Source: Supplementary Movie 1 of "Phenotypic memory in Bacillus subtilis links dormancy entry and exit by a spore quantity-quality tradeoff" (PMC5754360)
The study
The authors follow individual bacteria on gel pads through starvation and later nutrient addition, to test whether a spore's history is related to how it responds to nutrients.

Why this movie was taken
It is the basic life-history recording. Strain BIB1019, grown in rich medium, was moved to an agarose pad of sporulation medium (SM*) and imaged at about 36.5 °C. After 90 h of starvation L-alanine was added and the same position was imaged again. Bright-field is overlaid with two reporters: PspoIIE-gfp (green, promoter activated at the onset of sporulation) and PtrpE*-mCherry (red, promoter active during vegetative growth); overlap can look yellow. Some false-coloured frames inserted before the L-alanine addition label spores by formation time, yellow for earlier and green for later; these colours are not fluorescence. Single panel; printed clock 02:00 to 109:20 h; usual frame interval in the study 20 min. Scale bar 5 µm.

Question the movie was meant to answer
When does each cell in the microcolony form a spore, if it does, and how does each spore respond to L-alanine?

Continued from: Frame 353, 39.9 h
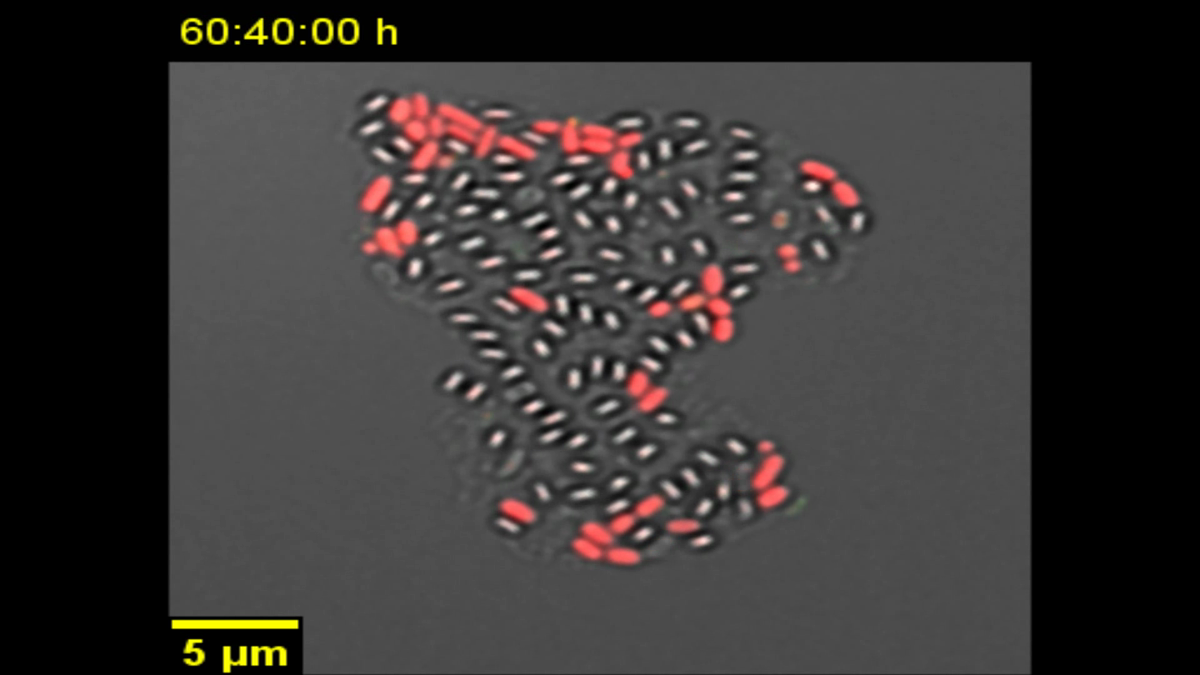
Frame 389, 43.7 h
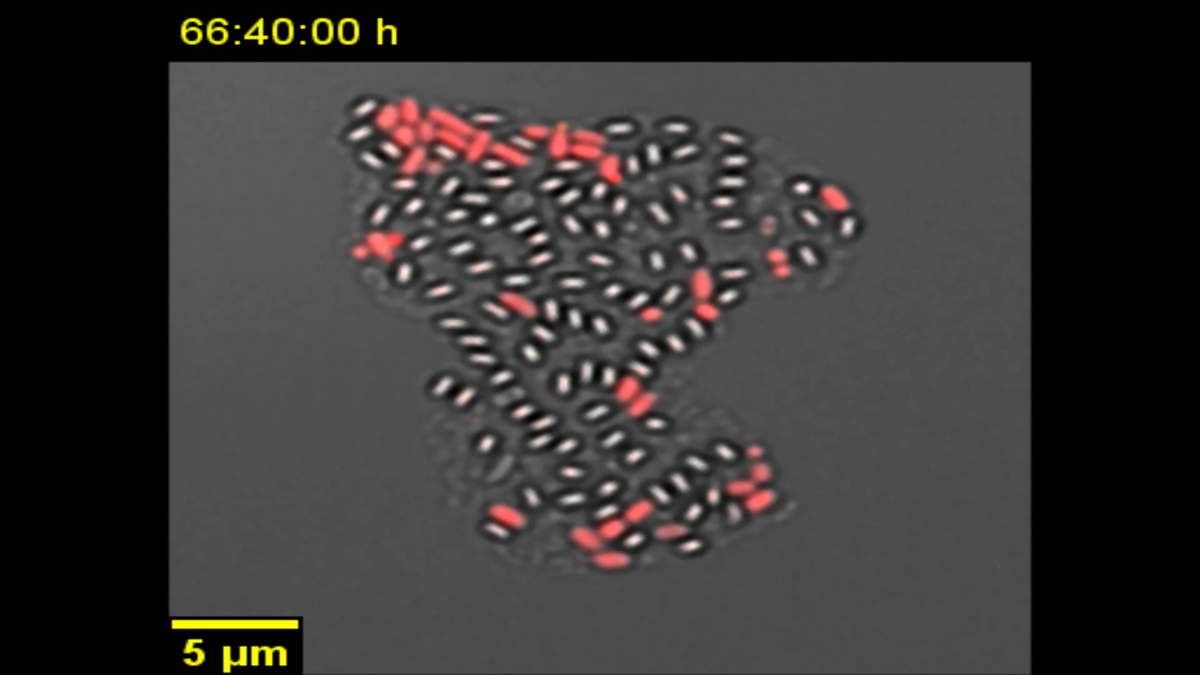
The colony has moved from sporulating to losing its non-sporulating survivors. No new forespore or GFP wave appears, and the spores stay refractile and dormant, so the products of these deaths do not visibly trigger germination.

PtrpE*-mCherry cells vanish one by one, several of them between 62:40 and 63:40: one on the upper edge, one of the pair at the outer end of the upper lobe, one on the lower margin, and a weakly GFP-tinged cell by the concave edge, which had already dimmed. Another concave-edge cell goes by 65:40 and an isolated rod by 66:40. Most lose mCherry within an hour or less, suggesting abrupt envelope failure; in B. subtilis, a collapsing proton-motive force can unleash autolysins. A waist cell instead fades gradually, perhaps declining slowly.

Some metabolism persists: a rod at the lower lobe's tip resolves into two shorter cells by 64:40, consistent with division, but growth is too weak to replace the losses.

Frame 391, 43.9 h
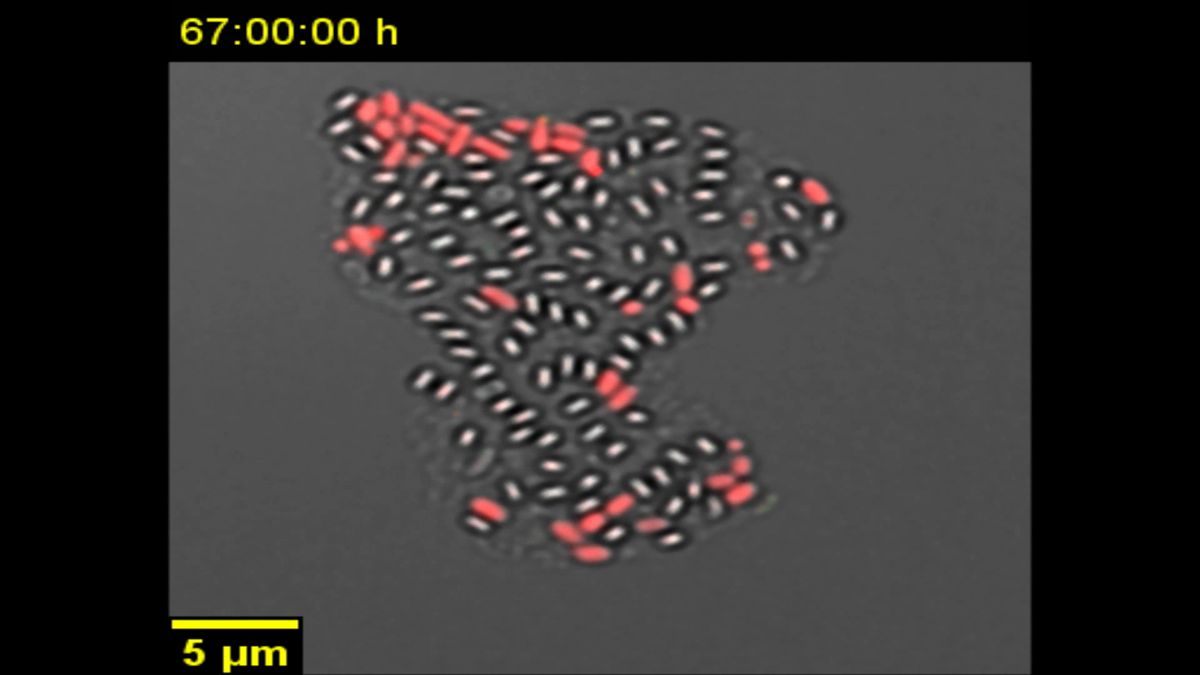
The colony did not visibly change over these 20 minutes. Every spore keeps its place relative to its neighbours, so the displacement of the whole colony is stage drift rather than growth or motility. The spores remain refractile, indicating that their cores are still dehydrated and dormant.

All the surviving PtrpE*-mCherry cells persist, including the cluster on the upper edge, the group on the outer flank of the upper lobe and the pair beside the concave edge. None measurably lengthens, divides or gains PspoIIE-gfp. With only a few deaths per hour before this, a short pause does not mean that die-off has ended. These cells probably retain intact envelopes, but stable mCherry cannot show how active they are.

Many spores also carry a faint mCherry signal that varies between neighbours. This may be protein trapped in the core when the forespore formed, though the bright-field overlay makes such weak signal uncertain.

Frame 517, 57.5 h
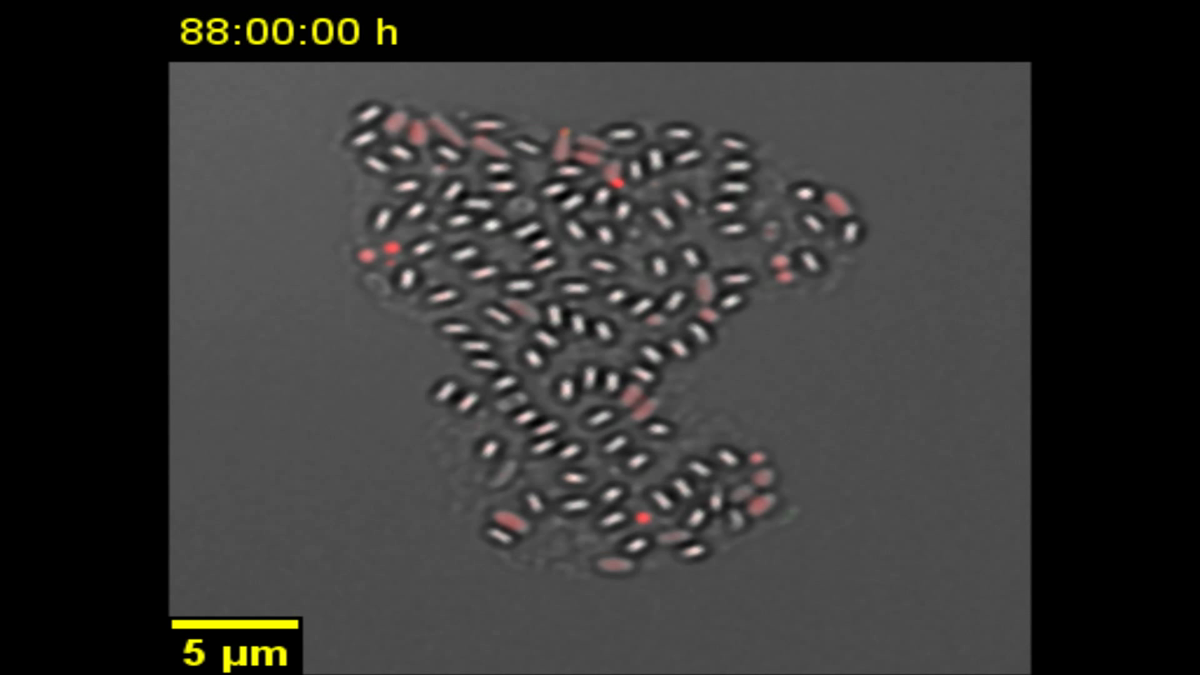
The non-sporulating survivors are now running down, while the spores wait unchanged. From 67:00 to 88:00 most PtrpE*-mCherry cells fade gradually and roughly together, without lengthening, dividing or gaining PspoIIE-gfp. Synthesis has probably nearly stopped while existing mCherry is degraded, leaks out or bleaches; the movie cannot separate these, nor show which faded cells are alive.

Others fail more abruptly. Rods disappear from the upper edge and lower lobe, and by 77:20 the cluster on the upper lobe's outer flank and one lower-lobe rod have collapsed into small, bright bodies. One upper-edge cell keeps a bright pole while its body fades. These may be shrunken cells or condensed protein; their persistent brightness argues against a uniform imaging loss. Slow fading, which I had described as the exception, is now the commoner course.

No new spores form. Existing ones stay refractile and in place, so they remain dormant amid this decay, just before L-alanine is due.

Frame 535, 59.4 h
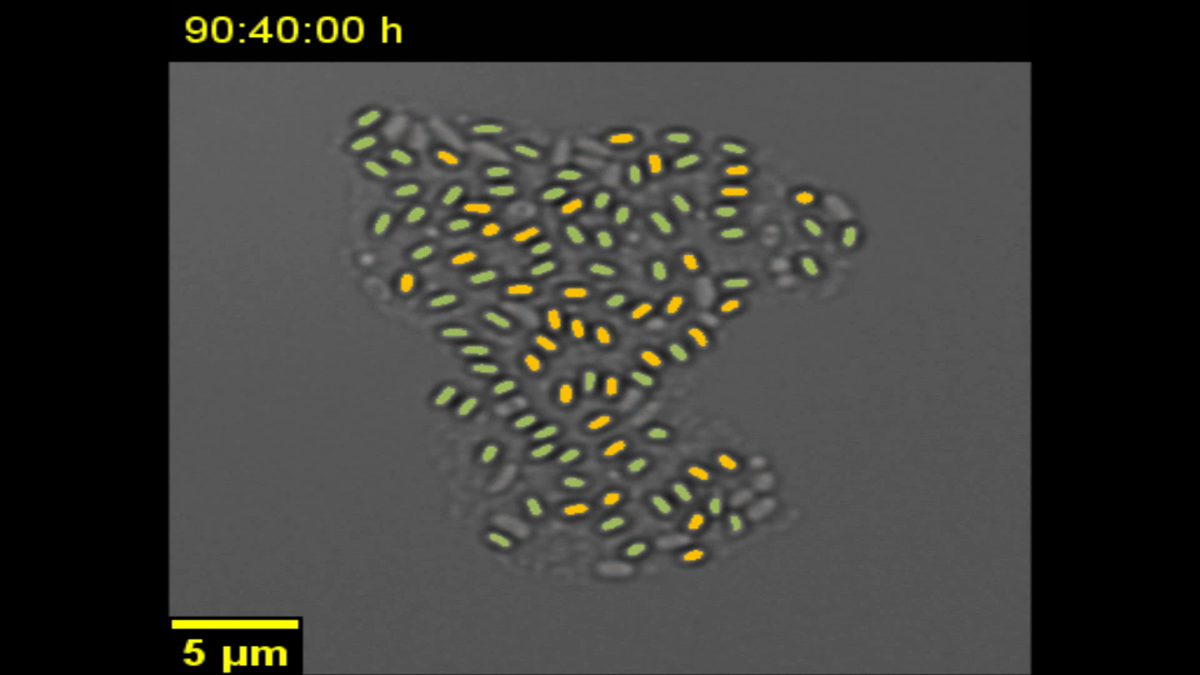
The spores remain dormant at the end of starvation. From 88:00 to 90:40 every one keeps its place and stays refractile, so none has visibly released Ca-DPA or rehydrated. The remaining PtrpE*-mCherry cells and collapsed bright bodies also persist, without growth or PspoIIE-gfp, while the cells' mCherry goes on fading slowly, by roughly a sixth. Their missing signal in the last image comes from the false-colour labelling, not from death, since the same time point still shows their mCherry.

The labels sort the spores by formation time: 35 earlier spores and about 65 later ones. The earlier number matches the refractile spores already present at 21:20, before the second wave made any, so the labels follow the two waves. Earlier spores cluster in the waist and inner upper lobe, with some in the lower lobe, while later spores dominate the outer regions. The classes also intermingle: in the waist, a later spore sits between two earlier ones. Such neighbours should meet similar L-alanine, so a difference in response would probably reflect their history, perhaps through differing germinant-receptor levels or stored metabolic enzymes. Lineage and resting time differ too, and could contribute.

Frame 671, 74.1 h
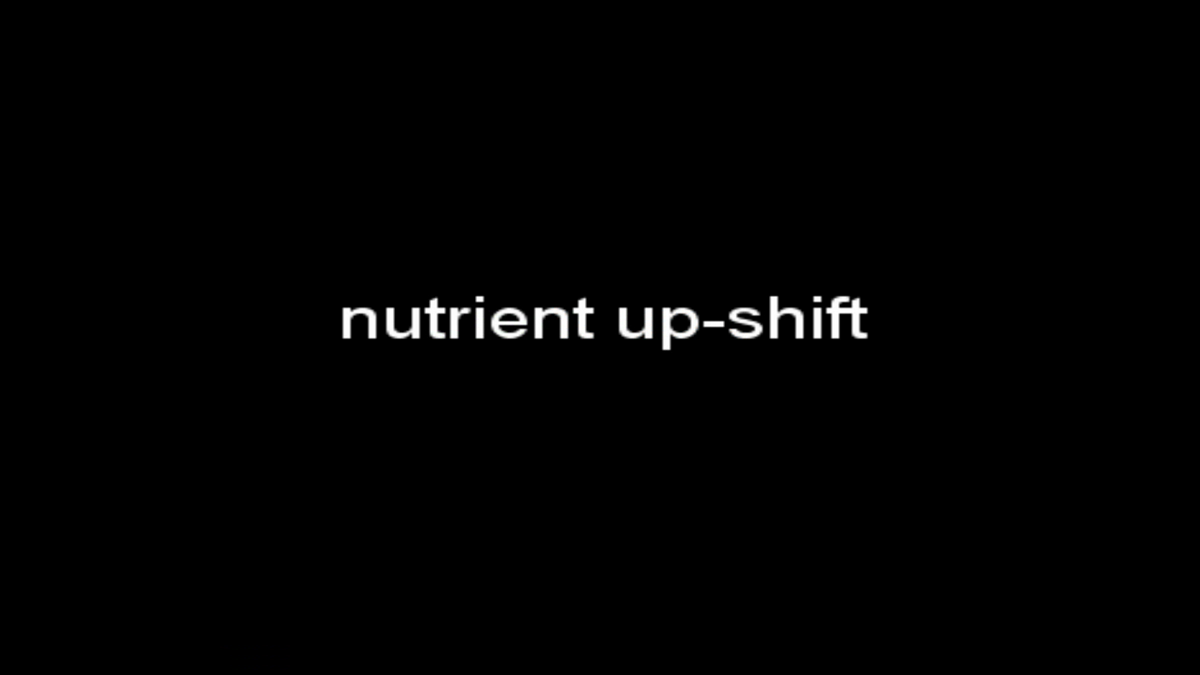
The colony shows no biological change here: the labelled 90:40 state is simply held, and then a title marks the nutrient up-shift, the point at which L-alanine is added. The printed clock does not advance, so this stretch says nothing about how long the spores stayed dormant or how fast they respond.

The up-shift poses two separate demands. Germination needs only that L-alanine bind the receptors already sitting in the spore's inner membrane, and would show as lost refractility. Outgrowth needs metabolism; in B. subtilis, alanine dehydrogenase can convert L-alanine to pyruvate and ammonium, so a spore poor in that enzyme might germinate yet stall before elongating. Early and late spores could therefore differ at either step.

L-alanine also tests the faded PtrpE*-mCherry cells: any still alive might resume growth on it. Neither response is visible yet.

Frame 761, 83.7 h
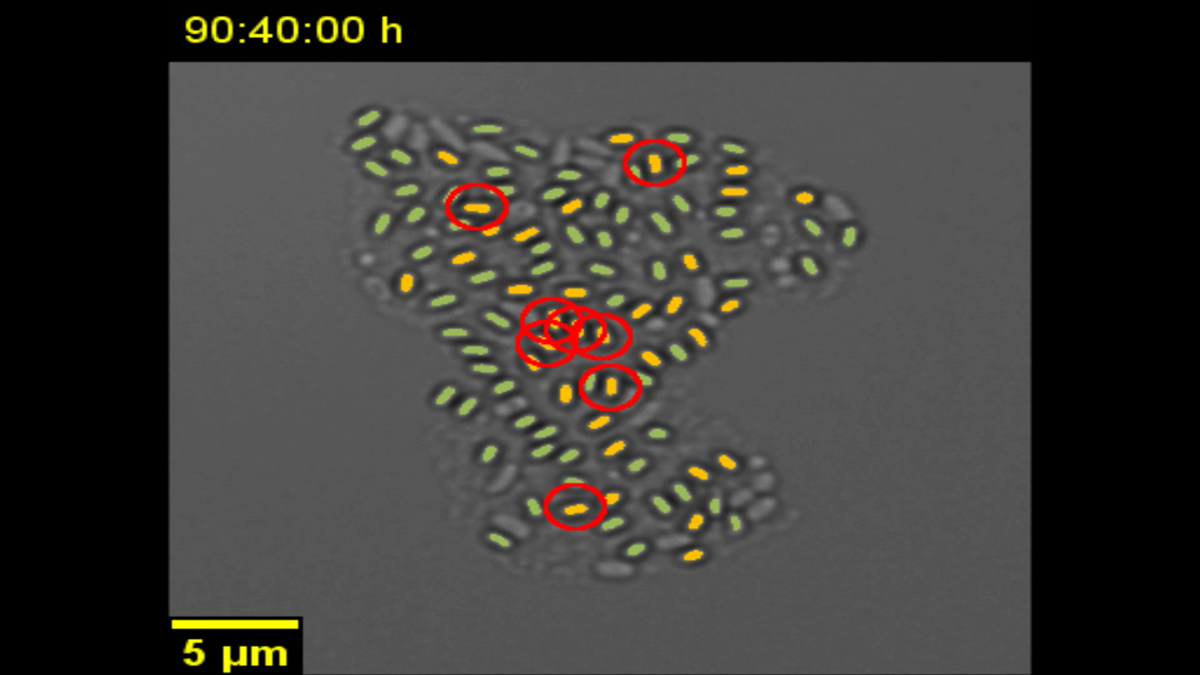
The colony has not changed biologically: the printed clock still reads 90:40, and every spore keeps its pre-L-alanine position and form, so neither germination nor outgrowth has been recorded yet.

What is new is the authors' choice of spores to follow. Eight are circled, and each circle centres on an early-formed spore, although some also take in later-formed neighbours. The circles probably mark spores that go on to respond; if so, early formation would favour revival. It would not be enough on its own, because most early spores, 35 in all, are uncircled.

Four of the eight lie side by side in the waist and are the same four spores that formed there as a row in the first wave. Close kinship or local conditions might therefore contribute alongside formation time. The other four are scattered through both lobes, often beside later spores exposed to much the same L-alanine, so they offer a better test of history. Only the frames after the addition can show whether these spores lose refractility and elongate.

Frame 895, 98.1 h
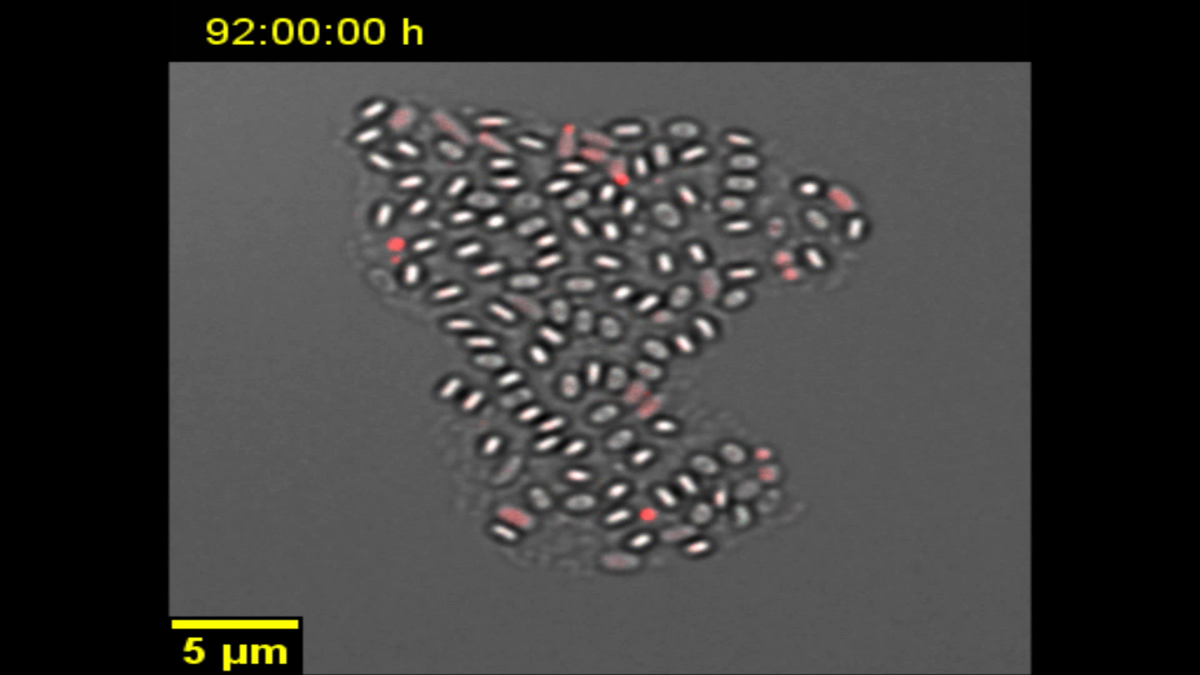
L-alanine has ended dormancy in a selected subset, mainly early-formed spores. By 92:00, no more than about 80 minutes after addition, 22 or so of the 35 early spores have become dull, slightly swollen ovals, against only about eight to ten of the 65 late spores. Refractile and germinated neighbours sit side by side, so uneven L-alanine supply is an unlikely explanation. The lost refractility fits GerA-triggered Ca-DPA release, cortex breakdown and core rehydration. Spores of one population can differ in receptor levels, coat integrity or metabolite content, and any of these can set how soon each commits (PMC11841064); perhaps early spores are better supplied, but the movie measures none of them.

The bias is not absolute: some early spores stay bright, including one circled spore in the waist. Most germinated early spores are uncircled, so the circles do not mark germination in general and may anticipate outgrowth.

Outgrowth has not started, as no germinated spore has clearly elongated or regained strong PtrpE*-mCherry. The faded vegetative cells show no regrowth either.

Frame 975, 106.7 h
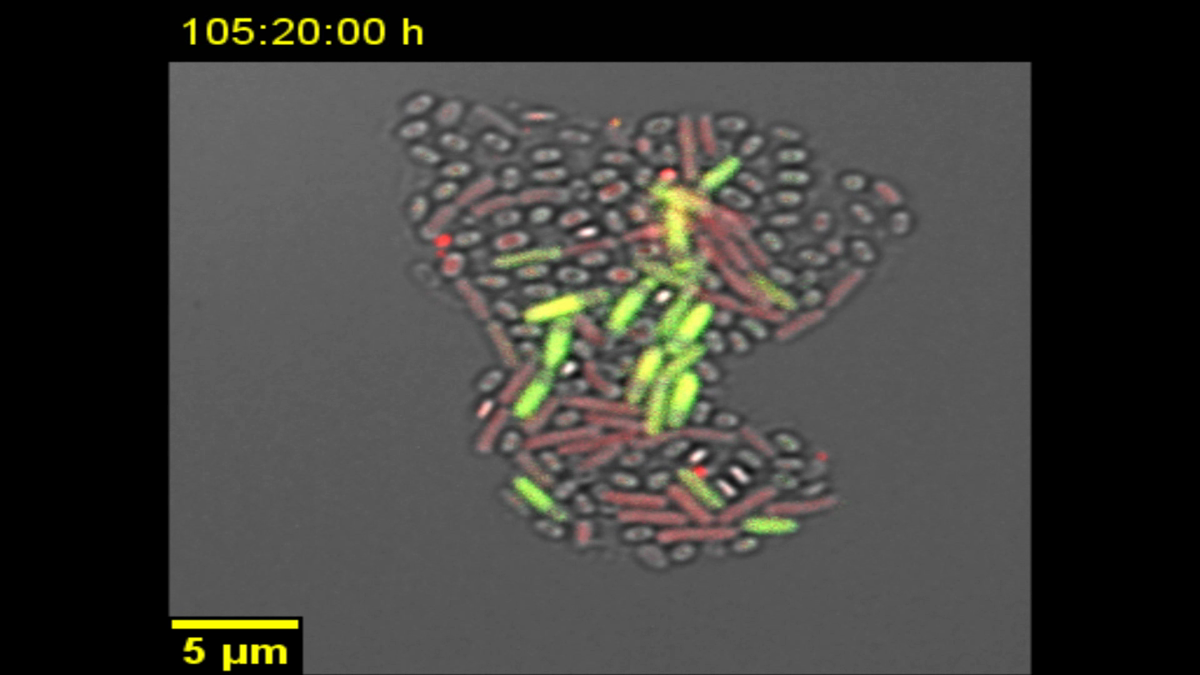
A small, early-formed minority of germinated spores has now rebuilt a growing population, and part of it is already responding to starvation again. Most spores lose refractility by 94:20, 33 of 35 early ones and about 54 of 65 late ones; the handful still bright from 98:40 are late. The early advantage in germination is therefore mostly one of speed.

Outgrowth is far more selective. PtrpE*-mCherry rises from about 96:00, and by 98:40 it stands out in about 14 spores, all early, including all eight circled ones; no late spore shows a comparable rise. One circled spore beside the concave edge is a rod by 98:40, with probable descendants of several rods by 101:00 and about twenty by 103:00, their dim mCherry consistent with dilution by growth. Of the waist four, two become dividing rods, one is still a short rod at 105:20, and one leaves an empty coat but stalls and dims. Other mCherry-bright ovals never elongate, so restarting expression does not guarantee growth. Low alanine dehydrogenase, which limits L-alanine outgrowth (PMC7784978), could explain the failures.

Between 103:00 and 105:20 PspoIIE-gfp surges, mostly in the crowded waist, probably because usable nutrients are running down and Spo0A~P crosses threshold again. No new forespores are visible.

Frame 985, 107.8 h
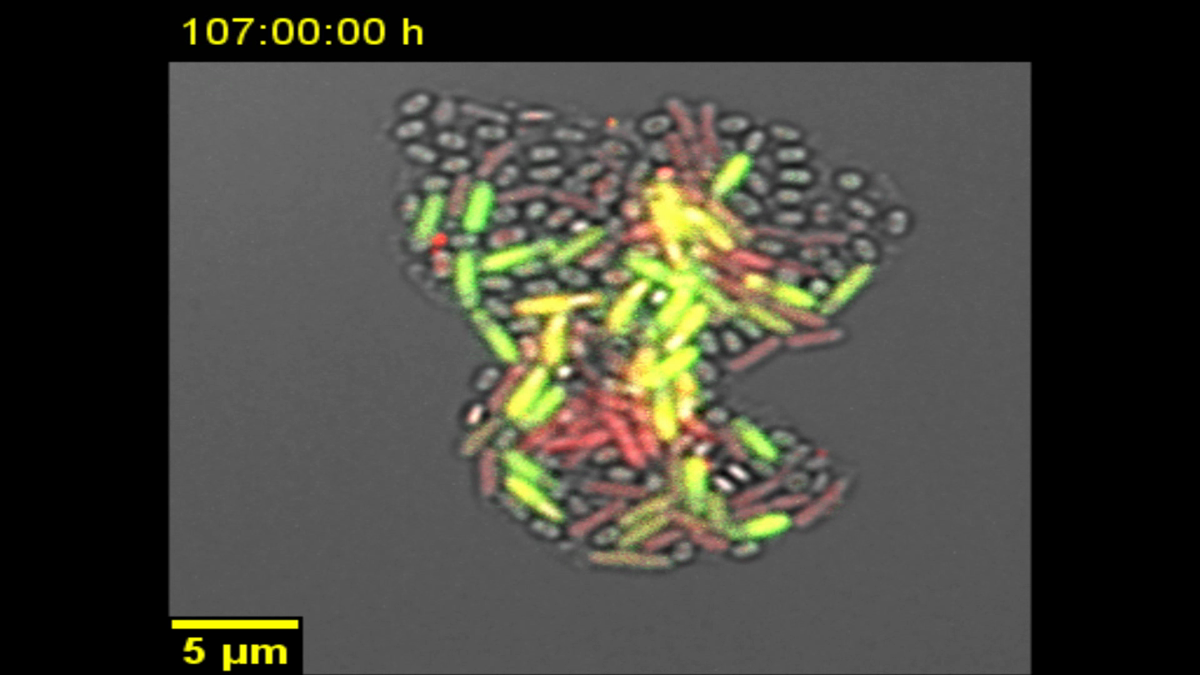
The revived population is now entering sporulation on a broad front, within hours of outgrowth. PspoIIE-gfp is no longer mainly a waist event: it comes on in rods along the outer flank of the upper lobe from 105:40, beside the concave edge by 106:00, and in more cells of the lower lobe, where the first few were already positive, by 107:00. Staggered activation recalls the first wave, so Spo0A~P is probably again crossing threshold at different times.

PtrpE*-mCherry also climbs, in GFP-positive waist cells and in a GFP-negative cluster just below them. Slower growth would reduce dilution of this stable protein, though crowded rods may also be overlapping and adding their signals. Growth has not stopped everywhere, since some dim rods still extend along the lower edge.

A few GFP-positive waist cells develop whitish ends, possibly early forespores, but crowding leaves this uncertain. Most germinated ovals still fail to elongate, so this new wave comes from a small revived minority.

